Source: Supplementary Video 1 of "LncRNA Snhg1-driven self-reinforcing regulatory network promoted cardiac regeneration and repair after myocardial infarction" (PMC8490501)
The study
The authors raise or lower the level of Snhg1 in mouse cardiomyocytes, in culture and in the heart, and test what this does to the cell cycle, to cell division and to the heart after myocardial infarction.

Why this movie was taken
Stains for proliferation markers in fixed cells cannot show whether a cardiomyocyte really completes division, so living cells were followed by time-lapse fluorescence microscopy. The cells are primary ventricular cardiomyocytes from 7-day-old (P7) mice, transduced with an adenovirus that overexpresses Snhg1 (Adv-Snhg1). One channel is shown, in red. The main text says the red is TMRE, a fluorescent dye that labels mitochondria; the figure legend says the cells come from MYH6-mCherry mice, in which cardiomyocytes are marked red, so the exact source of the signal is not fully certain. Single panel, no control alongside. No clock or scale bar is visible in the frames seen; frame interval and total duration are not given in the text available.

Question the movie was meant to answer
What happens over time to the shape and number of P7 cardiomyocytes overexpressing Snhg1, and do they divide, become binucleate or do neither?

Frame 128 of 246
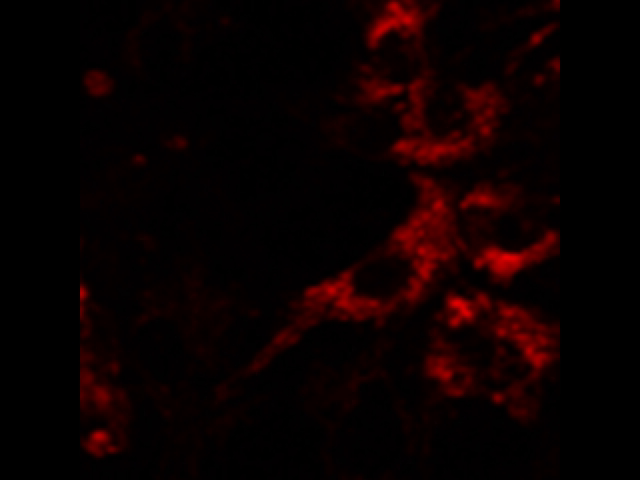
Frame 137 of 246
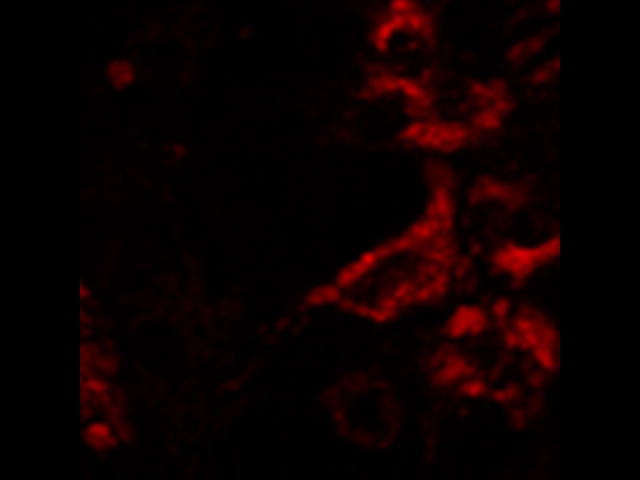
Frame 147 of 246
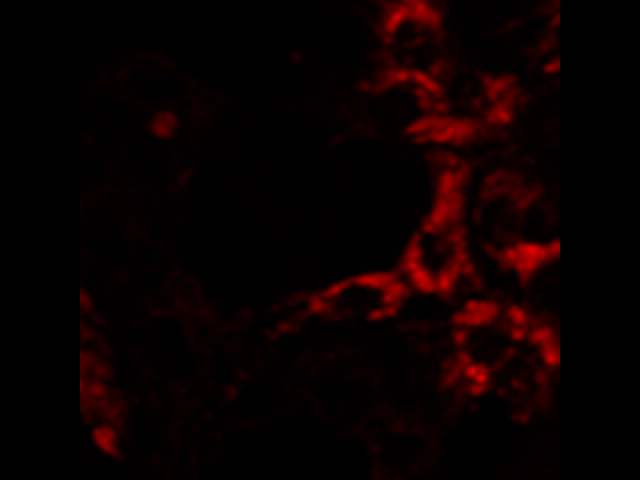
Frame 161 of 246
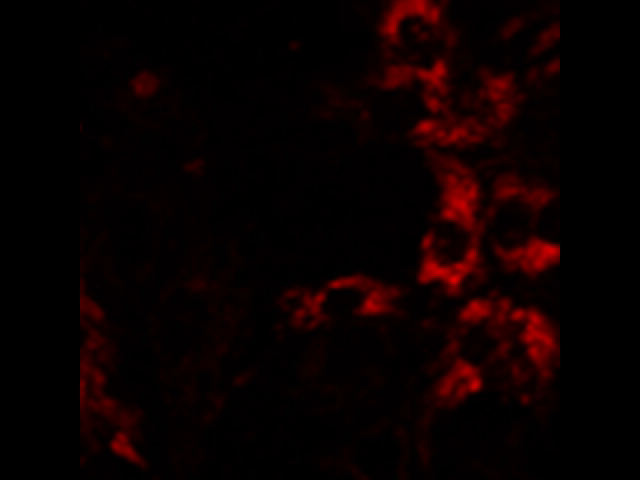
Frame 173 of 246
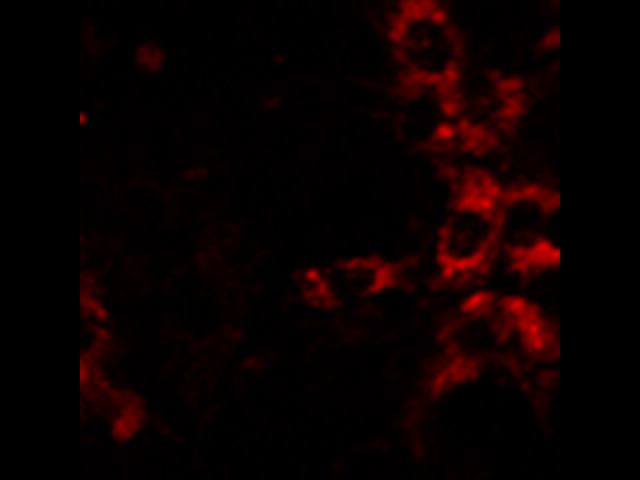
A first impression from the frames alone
A presumed cardiomyocyte divides while flat, angular and still anchored at both ends. The frames show one dark nucleus-sized void at frames 126-128, then a grain-filled space by 137, two small voids at 140, a cleft by 147 and two bodies by 154. The body stays triangular, with its upper tip close to the arch cell and a thread along the old arm. Most cultured cells, including the faint neighbour, round up in mitosis. Residual myofibrils or maintained junctions probably held this cell flat. A flat division could escape a screen that relies on rounding, and may bear on whether a postnatal cardiomyocyte finishes the furrow.

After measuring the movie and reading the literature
Heart cell splits without fully rounding up
In the published movie one presumed heart muscle cell goes from one nuclear space to two separated cells while only partly rounding, whereas one faint neighbour in the same field forms a ring and then appears to split at almost the same time.

What cannot be tested comes first. The claim needs a chromatin label, a membrane or midbody label, cell height and a cardiomyocyte marker for this cell; the movie has none. It also needs rounding compared between Snhg1 and control cells, but no control division was seen in sampled frames.

Most cultured animal cells round up to divide. A live study of newborn mouse cardiomyocytes reported that spread cells made a second nucleus without splitting, while cells that split went through rounding (PMC4558647). A cell that splits without rounding would matter for how divisions are scored.

The division is visible. One nuclear void persists to frame 128, fills with grainy signal by 137 and gives way to two voids at 139-142; the body parts by 152-154. Automated void counting was too noisy to confirm this. The bridge between the bodies falls from 0.54 at frame 144 to 0.08 at 154 and stays low in sampled frames to 240, although it fluctuates before 144. Focus is steady and saturation negligible. Only 103 of 246 frames are distinct.

The shape claim holds in part, for one cell. Of three likely divisions, this one is angular, the faint neighbour rounds and the one in Video 2 is ambiguous. At frame 137 the target has circularity 0.43 and the neighbour 0.74. The measure can therefore find a round cell, but the masks were not treated alike and both outlines are clipped, so the gap may be exaggerated. The target also contracts: it loses about a third of its length and its arm more than half of its share of signal, leaving a thread. That is partial rounding with something like a retraction fibre, seen at 10x/0.3 NA without z.

Identity is open: purity was about 80% and text and legend disagree on the red label. The cause is untested. Neonatal rat cells lose striations within about 30 min in early prophase, which speaks against residual myofibrils; zebrafish cardiomyocytes that keep distant sarcomeres and neighbour contact speak for it being possible.

The paper reports this division and shows this cell in Figure 2F; no comment on shape was found. The figure's clock does not fit: '12 h' to '22 h' spans 3-4 distinct images, '22 h' to '24 h' about 11. At the stated 10 min interval the split takes roughly 70-80 min, as in ordinary mitosis.

Verdict: an already published division with incomplete rounding that was not discussed; one unlabelled apparent exception of a known kind.

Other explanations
1) Ordinary mitosis with brief or partial rounding and retraction fibres: about 40%. For: arm shortening, circularity peak at 137. Against: the peak shape is still elongated. 2) Two overlapping cells sliding apart: about 8%. Against: one void for many images, then filling, then two small voids; not excluded without a membrane label. 3) A binucleate cell tearing, or a nucleus moving in and out of focus: about 5%. Against: steady sharpness and one void beforehand. 4) The cell is a non-myocyte: about 25%, separate from the shape question. Purity is about 80%; the text says TMRE, which is not cell-type specific, the legend says MYH6-mCherry; no end-point cTnT for this cell. The faint neighbour's type is also unknown, so the contrast may be between cell types. 5) Splice, drift or focus artefact: under 3%.

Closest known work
Nearest: PMC4558647 (opened): P1 mouse cardiomyocytes, 10 min live imaging; cells that binucleate stay spread and attached, cells that complete cytokinesis go through mitotic rounding. Same assay and nearly the same cell; left as new: one P7 Snhg1-overexpressing cell that separates while only partly rounded, an apparent single exception. 
PMC8489017 (opened): adult zebrafish heart slices; some cardiomyocytes keep sarcomeres away from the nucleus and neighbour contact through division. Same idea; other species, tissue and labels. 
PMC4872764 (opened): tumour cells in 3D collagen divide while elongated, so unrounded division is a known kind. 
PMC8880351 (opened): human iPSC cardiomyocytes, M-phase scored by 'rolled-up morphology', a screen that could miss such a division. 
PMC4467976 (opened): alpha-actinin striations are lost within about 30 min in early prophase in neonatal rat cells; speaks against residual myofibrils as the cause. 
PMC12136222 (opened): adult human cardiomyocyte cytokinesis by time-lapse; no statement on rounding in the passages read. 
PMC7423972 (search abstract only): review of mitotic rounding.

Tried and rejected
Splice, focus and saturation artefacts: rejected. Simple threshold segmentation merged the target with neighbours (circularity 0.13 at 137, not used); replaced by a polygon-limited one. Automated void counting gave several small holes per frame and does not independently support one void becoming two; that rests on the images. Bridge measure before 144 is not usable. Neighbour segmentation outside 134-139 picks up unrelated signal. Video 2 shape values are only suggestive. Searches for unrounded mammalian cardiomyocyte cytokinesis found no direct match, which does not prove absence. Not run: equal-mask re-measurement of both cells, and frame-by-frame search of Videos 3 and 4.

